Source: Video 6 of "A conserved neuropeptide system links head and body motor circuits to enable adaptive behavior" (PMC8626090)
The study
The authors ask how the neuropeptide NLP-12 and its two receptors, CKR-1 and CKR-2, act on motor circuits as worms crawl on food or search after food is removed. They use mutants, overexpression, light-driven activation or silencing of neurons, and calcium imaging.

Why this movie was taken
The SMDs are four motor neurons that innervate dorsal and ventral head and neck muscles. Here the red-light-activated channel Chrimson is expressed from the odr-2(16) promoter, which primarily labels SMD and RME head neurons. One-day-old adults crawl on agar thinly seeded with bacteria and are filmed for 1 min without light, then 1 min under a 625 nm LED. Left panel, labelled "prestimulus": no stimulation. Right panel, labelled "stimulation ON": during light; its background is darker. The panels play side by side; whether both show the same individual is not stated. No fluorescent marker is shown. Described as a 20-s video, sped up 4×; no clock or scale bar.

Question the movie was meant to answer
Does stimulating these head neurons alter the worm's posture or path, and if so how?

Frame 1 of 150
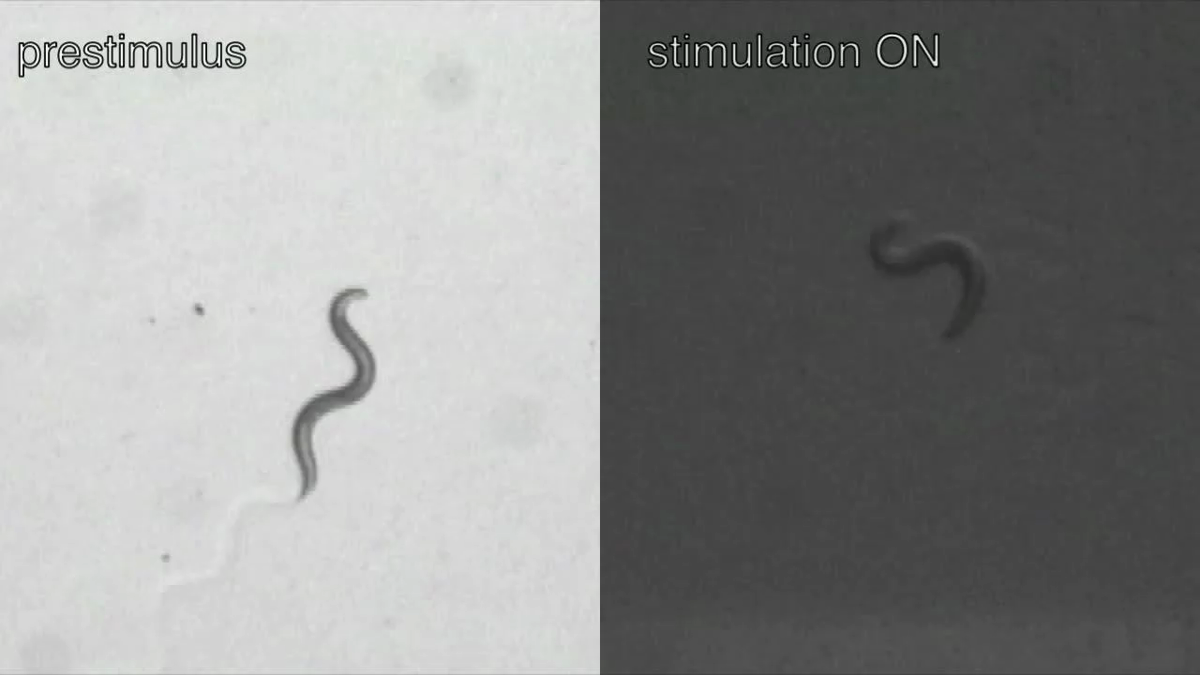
A crawling worm moves by alternately contracting dorsal and ventral body-wall muscles, and because it lies on its side these bends show as left-right curves on the agar. Known work suggests that the head starts each bend and that motor neurons sensing the curvature ahead pass it tailward, so head bending helps set both the depth of the wave and the direction of travel. The four SMDs are cholinergic and excite dorsal or ventral head and neck muscle; the RMEs are GABAergic and normally restrain head bending. Chrimson depolarizes both classes in red light, so the experiment asks whether driving this mixed set deepens bends or redirects the path.

Without light, the worm is in ordinary forward locomotion: a regular, shallow wave runs along its body, its head tip is bent to one side, and the groove trailing from its tail records a gently sinuous track. Under light, the worm is bent much more sharply, with one end hooked round and a deep curve through the rest of the body, so end-to-end length is short. This fits strong head and neck muscle drive, but a single posture could also be a spontaneous turn or reversal, and which end is the head is not yet certain.

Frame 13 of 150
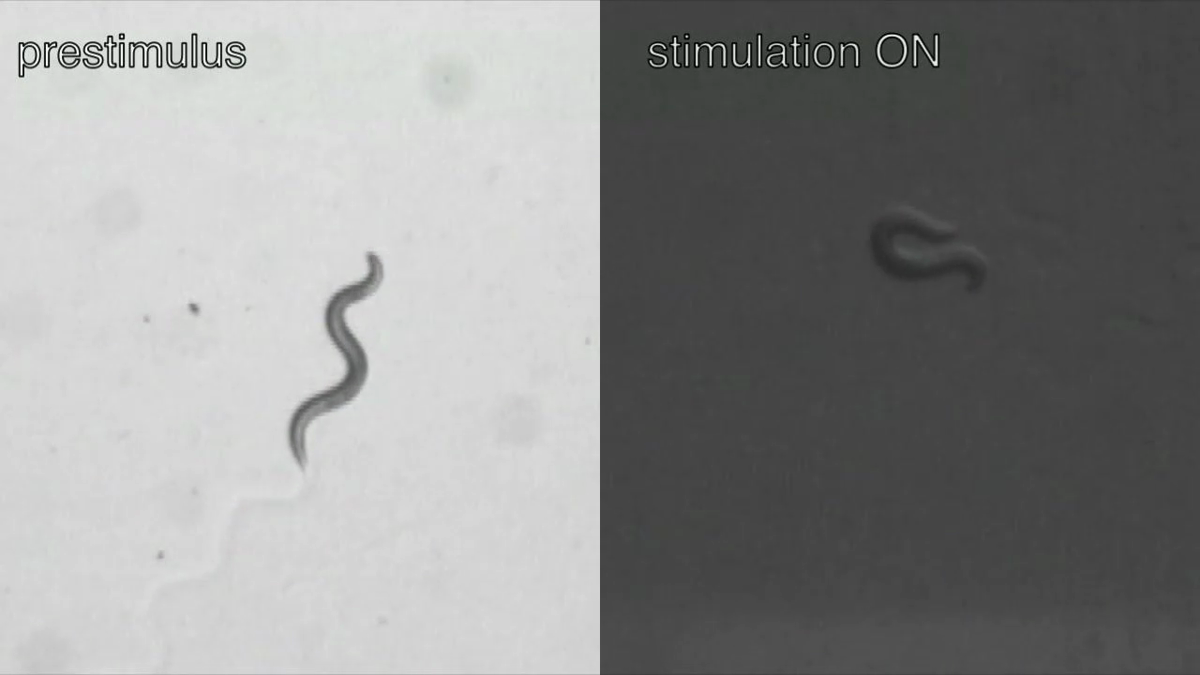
The unstimulated worm completes one head-bend alternation: its tip starts hooked to one side, straightens, then begins curling the other way, as expected when head muscles on opposite sides take turns. The bends behind the neck stay almost fixed on the agar while the body slides through them and the tail leaves more groove, so the wave passes tailward as fast as the worm advances.

Under light, the hooked end leads and the body slides after it by about a fifth of a body length, folding into a hairpin in which the leading part runs back alongside the rest. Leading does not make that end the head. The trailing end swings sideways by about half a body width off the track it should be following, as a head does when a worm backs up, whereas the unlit worm's tail stays in its groove. The stimulated worm is therefore probably crawling backward, tail first, with its head still bending behind it. Known work assigns backward crawling to A-type motor neurons, with bends passing from tail to head (PMC5780044), so this hairpin would be a tail-initiated bend, not a neck contraction driven directly by SMDs. If the hooked end is the head after all, prolonged one-sided neck drive would fit.

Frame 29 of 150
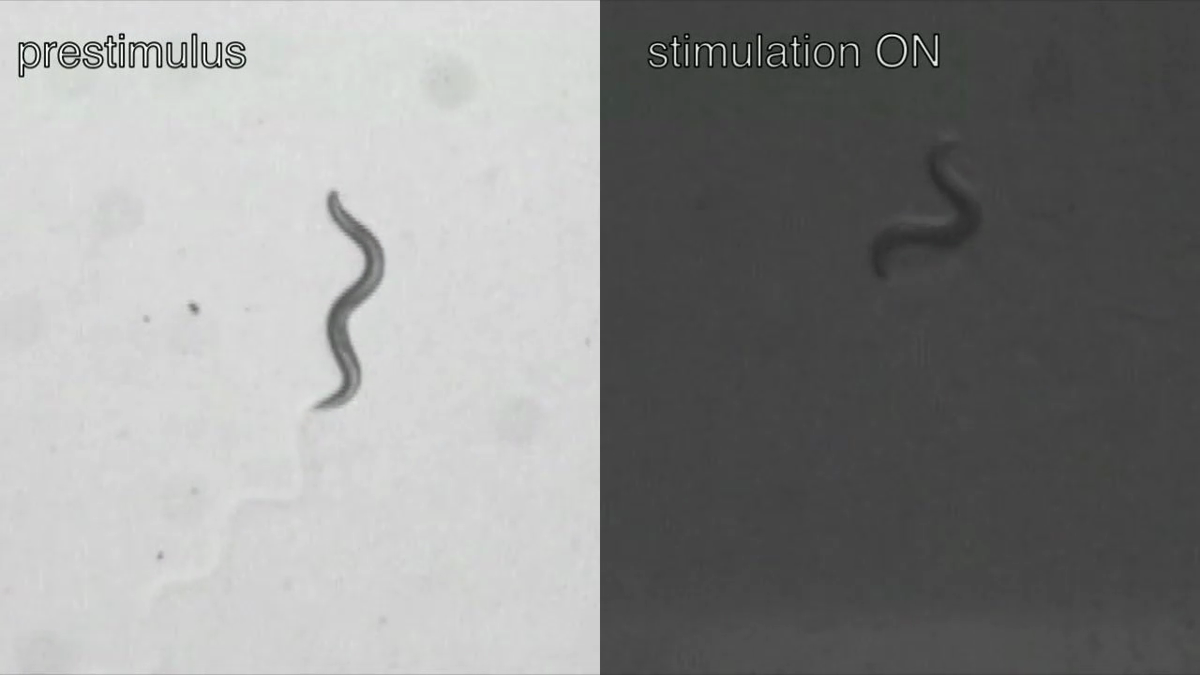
The stimulated worm keeps crawling in the same direction, probably still backward, and leaves the hairpin by contracting the opposite side of its leading, probably tail, end. That end swings away from its neighbour and moves off along a new, oppositely curved path, while the trailing end is drawn round the old hairpin along the existing track. Bends on opposite sides therefore still alternate under steady light, and each is deep. In a backing worm this alternation is probably generated by A-type motor neurons in the body, so it says little about whether Chrimson has locked the neck. The trailing end stays in its track this time, so the reading of backward travel still rests on its earlier sideways swing. The leading tip is already curling back the other way.

Without light, the worm holds one gentle head bend and only now starts the next. It slides a little over a quarter of a body length along its track, against nearly half for the stimulated worm, consistent with slow crawling on food. One reversal with deep bends could still be spontaneous.

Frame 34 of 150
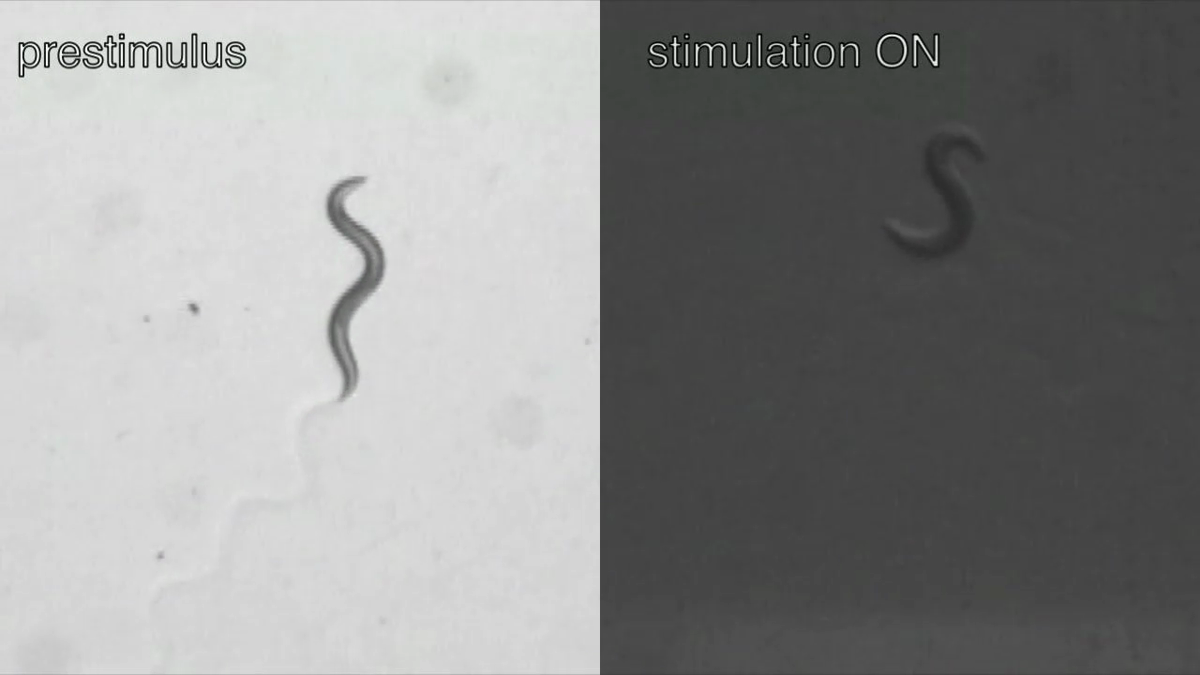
The stimulated worm now shows its head at the trailing end. While the body slides backward by about an eighth of its length, that end leaves the track and sweeps across the agar by more than half a body width, switching its bend to the other side. A tail pulled along by a forward-crawling worm follows its groove, as the unlit worm's does, so this is probably the head bending during a reversal. The leading, tail end meanwhile contracts the same side that made the hairpin, giving a compact S with two deep, opposite curves. Head swings during backing fit SMDs that are driven by Chrimson while other circuits set the direction of travel; other work describes head movements being suppressed early in touch-evoked reversals (PMC3614513), so active swings here are notable. The deep curves nearer the tail need another explanation, such as strong A-type motor drive.

The unlit worm makes its own head swing over the same interval, turning the tip roughly at right angles to its path while the curves behind stay shallower and the body advances slightly. Head bending without light is therefore not small; the clearer difference is how deeply the curvature extends along the body.

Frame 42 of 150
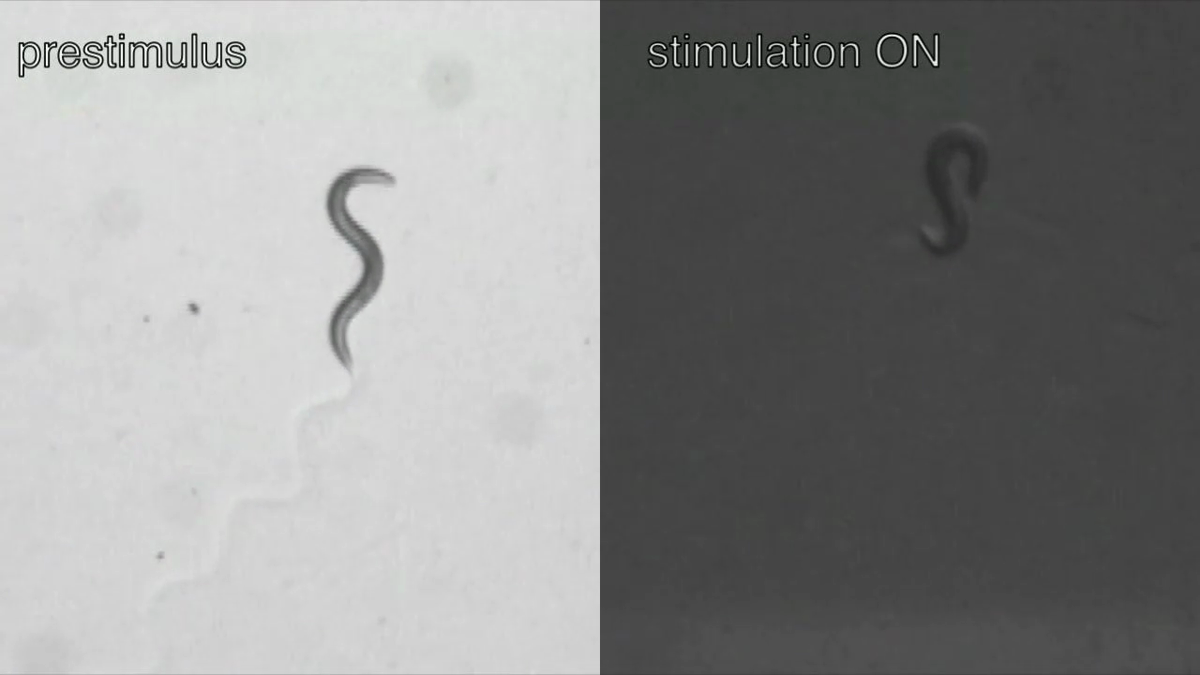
The stimulated worm backs up more and more slowly, almost stopping by the end of this 4 s interval after about one body length of backward travel in all. Its tail end deepens its third bend into a second hairpin on the same side as the first and now points back alongside the midbody. Its head, still trailing, keeps curling toward the opposite side and pulls off its track rather than following it. A reversal of this length, some 20 s, is long: wild-type worms favour forward crawling with occasional short backing (PMC5780044). Chrimson might be engaging the backing circuit indirectly, or a spontaneous reversal might be prolonged. The head curl is the part of this posture that driven SMDs could most directly explain.

The unlit worm partly straightens its head tip, then bends it more strongly to the same side, while the curves behind stay shallow and its tail advances. This is probably a quick foraging movement riding on the slower neck bend. Its progress along its track is now close to the stimulated worm's, so the earlier speed difference was not sustained.

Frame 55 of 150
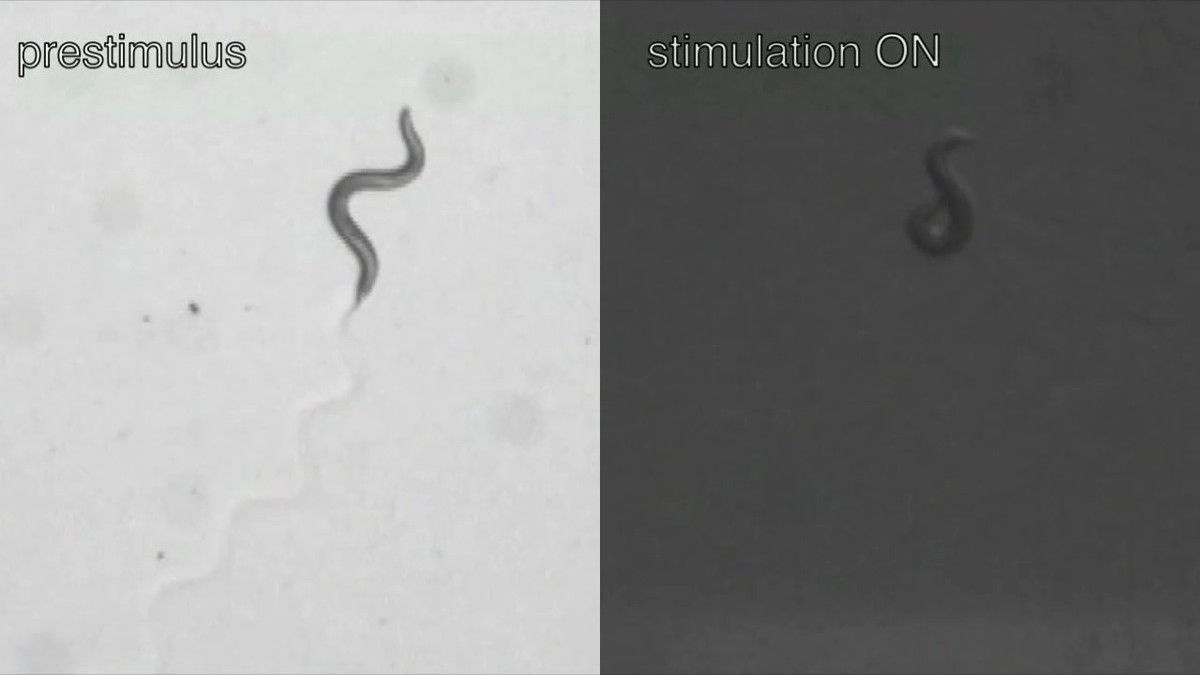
The stimulated worm ends its reversal and starts forward. For about 4 s the body hardly travels, with only the head curling a little further; then, over nearly 3 s, the end that had been trailing leads. The head slides round its own bend until it closes a loop against the body, while the tail withdraws around its old hairpin. Both ends following the existing curve shows a true change of travel direction rather than simple relaxation. In other work, long reversals tend to end in an omega turn, begun by a steep ventral head bend as forward crawling resumes (PMC3614513), and this sequence fits. Chrimson-driven SMDs could deepen that head bend, which is now on the opposite side from the tail's hairpins, but a spontaneous reversal and turn would start the same way.

Without light, the worm straightens its head, counterbends and keeps advancing. Its previous right-angle head bend now lies behind the neck, nearly fixed on the agar, so I must correct the earlier contrast: the unlit worm also carries a fairly deep bend rearward, but within an open wave that preserves forward progress.

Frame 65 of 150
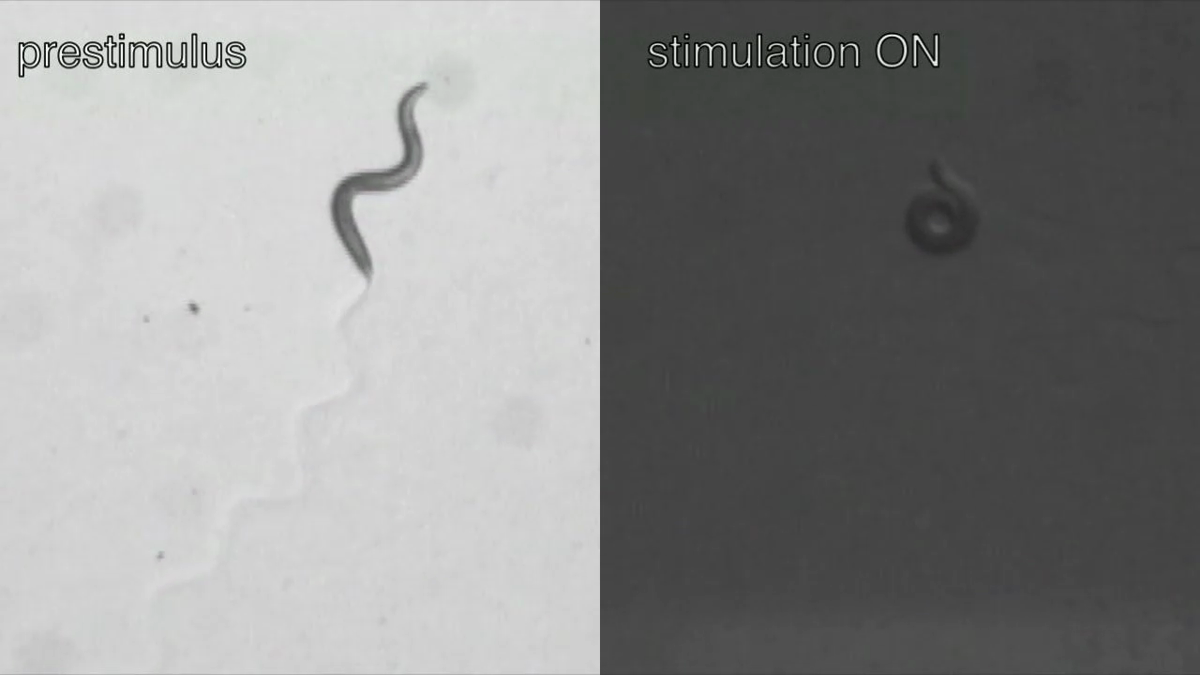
The stimulated worm coils into a nearly closed ring as it crawls forward, with strong contraction along one side of much of its body. Over about 5 s, the head slides round the inside of its own bend while the tail is drawn in and left as a short stub. Most of this happens in the first half; the coil then largely holds. A curl this tight at the head end is where SMDs act most directly, and alternation has stalled on one side, perhaps because Chrimson-driven SMD output outlasts the usual switch. Coming straight after a long reversal, however, it is also what a spontaneous omega turn looks like, with the head sliding along the body (PMC3614513). If this is such a turn, the contracted side is probably ventral, but the movie does not show which side is which.

The unlit worm advances only about a tenth of a body length and slows, its tail sliding out of the last bend while its head tip starts a small new one.

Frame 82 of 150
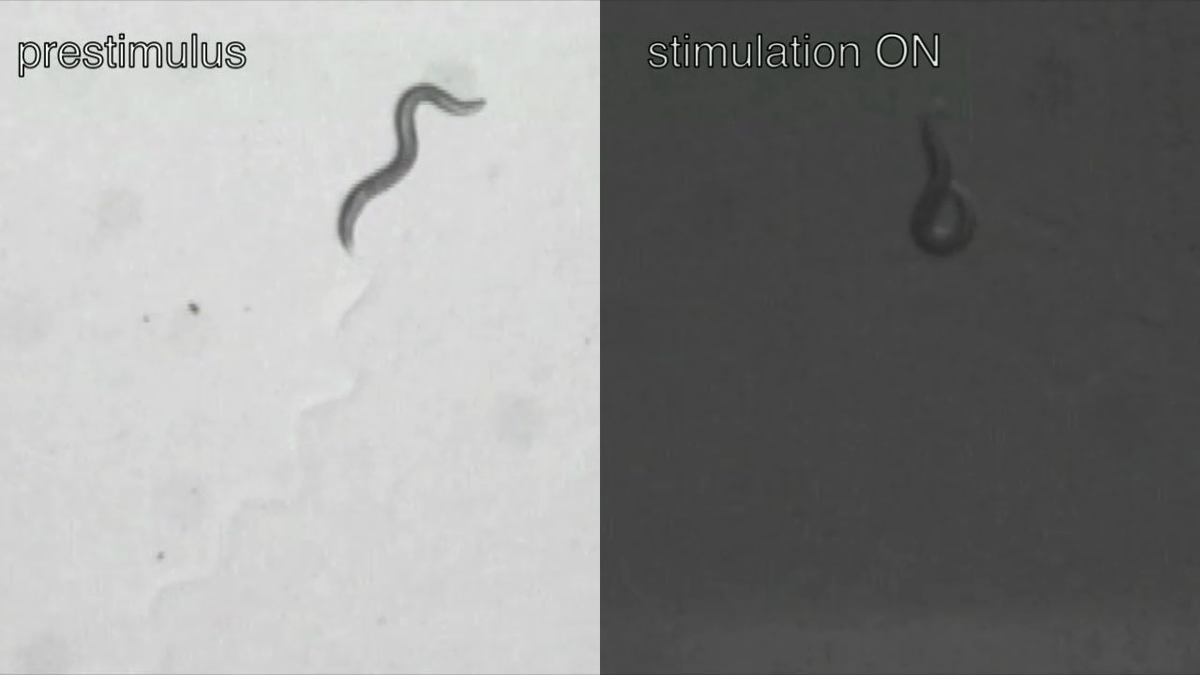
The stimulated worm holds its one-sided coil for about another 4 s, then breaks out head first. The tail stub is drawn in, leaving an almost closed ring. The head, lying inside the ring, swings outward across the tail and pushes out beyond it about 6 s into the interval, then lengthens as the ring opens into a teardrop loop. The emerging part is continuous with the far side of the ring, and the tail tip remains visible as a separate stub beside the crossing, so the stub has not simply re-extended. The release shows that steady Chrimson drive prolongs a bend at most and does not lock it. Opposing muscle probably regains control through rhythmic input or body-bend feedback. A spontaneous omega-like turn could end the same way.

Over the same roughly 9 s, the unlit worm deepens its neck bend past a right angle, straightens the head and starts a counterbend. It advances modestly, with its rear bends flattening as they run off the tail.

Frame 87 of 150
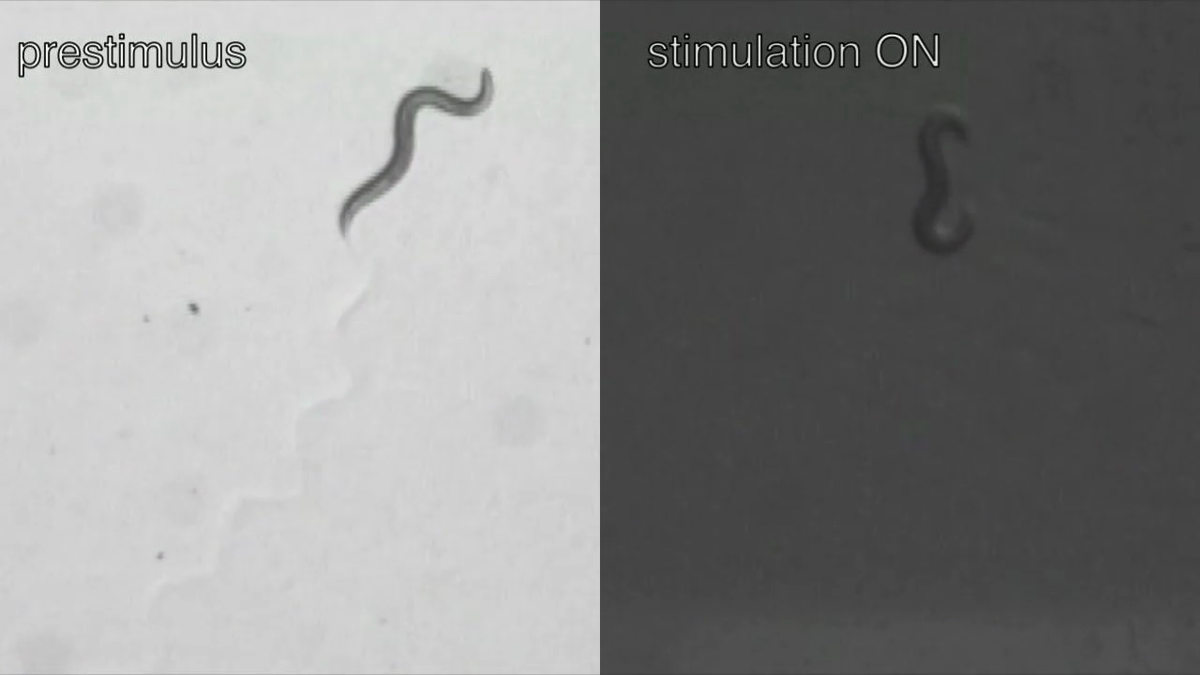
The stimulated worm leaves its coil by forward crawling. Over just under 3 s the freed head lengthens and curls over, while the tail is drawn back round the ring until the loop opens into a hook, each part following the same curve.

The neck swings past a right angle, so the tip points back toward the body, on the same side as the coil. Only a shallow counterbend separates these two deep bends. The rhythm has therefore restarted, but lopsidedly: probably one side's neck muscles are favoured, through unequal Chrimson-driven SMD output or an existing turning bias. Simple, equal strengthening of both half-cycles fits less well here.

Without light, the worm carries its head counterbend to about a right angle over the same interval, while its tail creeps forward. Its neck swings about as promptly but less deeply, and the bends behind stay open.

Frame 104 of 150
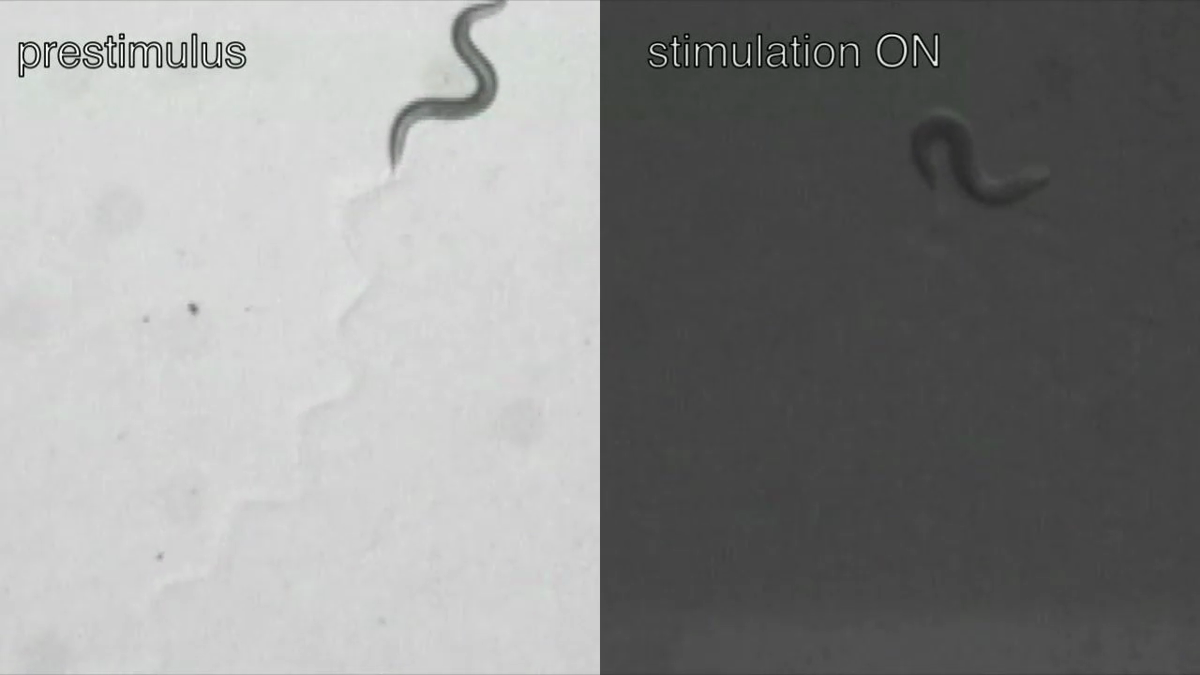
The stimulated worm completes another hairpin, then counters it with forward crawling. For about 4 s its head slides back alongside its rear. Over the next 5 s the opposite neck muscles contract and the head swings away through about a right angle, while the tail is drawn out of the old coil and up toward the bend. The hairpin itself stays almost fixed as the body slides through it, so the leading end is almost certainly the head.

This counterbend is much deeper than the last, so the lopsided rhythm I inferred is not constant. Large bends on both sides again fit Chrimson-driven SMDs strengthening whichever side the rhythm favours, with the coil-side bends still the tightest. The RMEs evidently do not cancel this, though the movie cannot separate their effect.

The unlit worm also bends its head over, straightens and counterbends, carrying fairly deep bends rearward. Its tail advances perhaps a third of a body length along an onward path. The stimulated worm slides at least as far along its own curve but is displaced less, so sharper turning, not slower crawling, keeps it local.

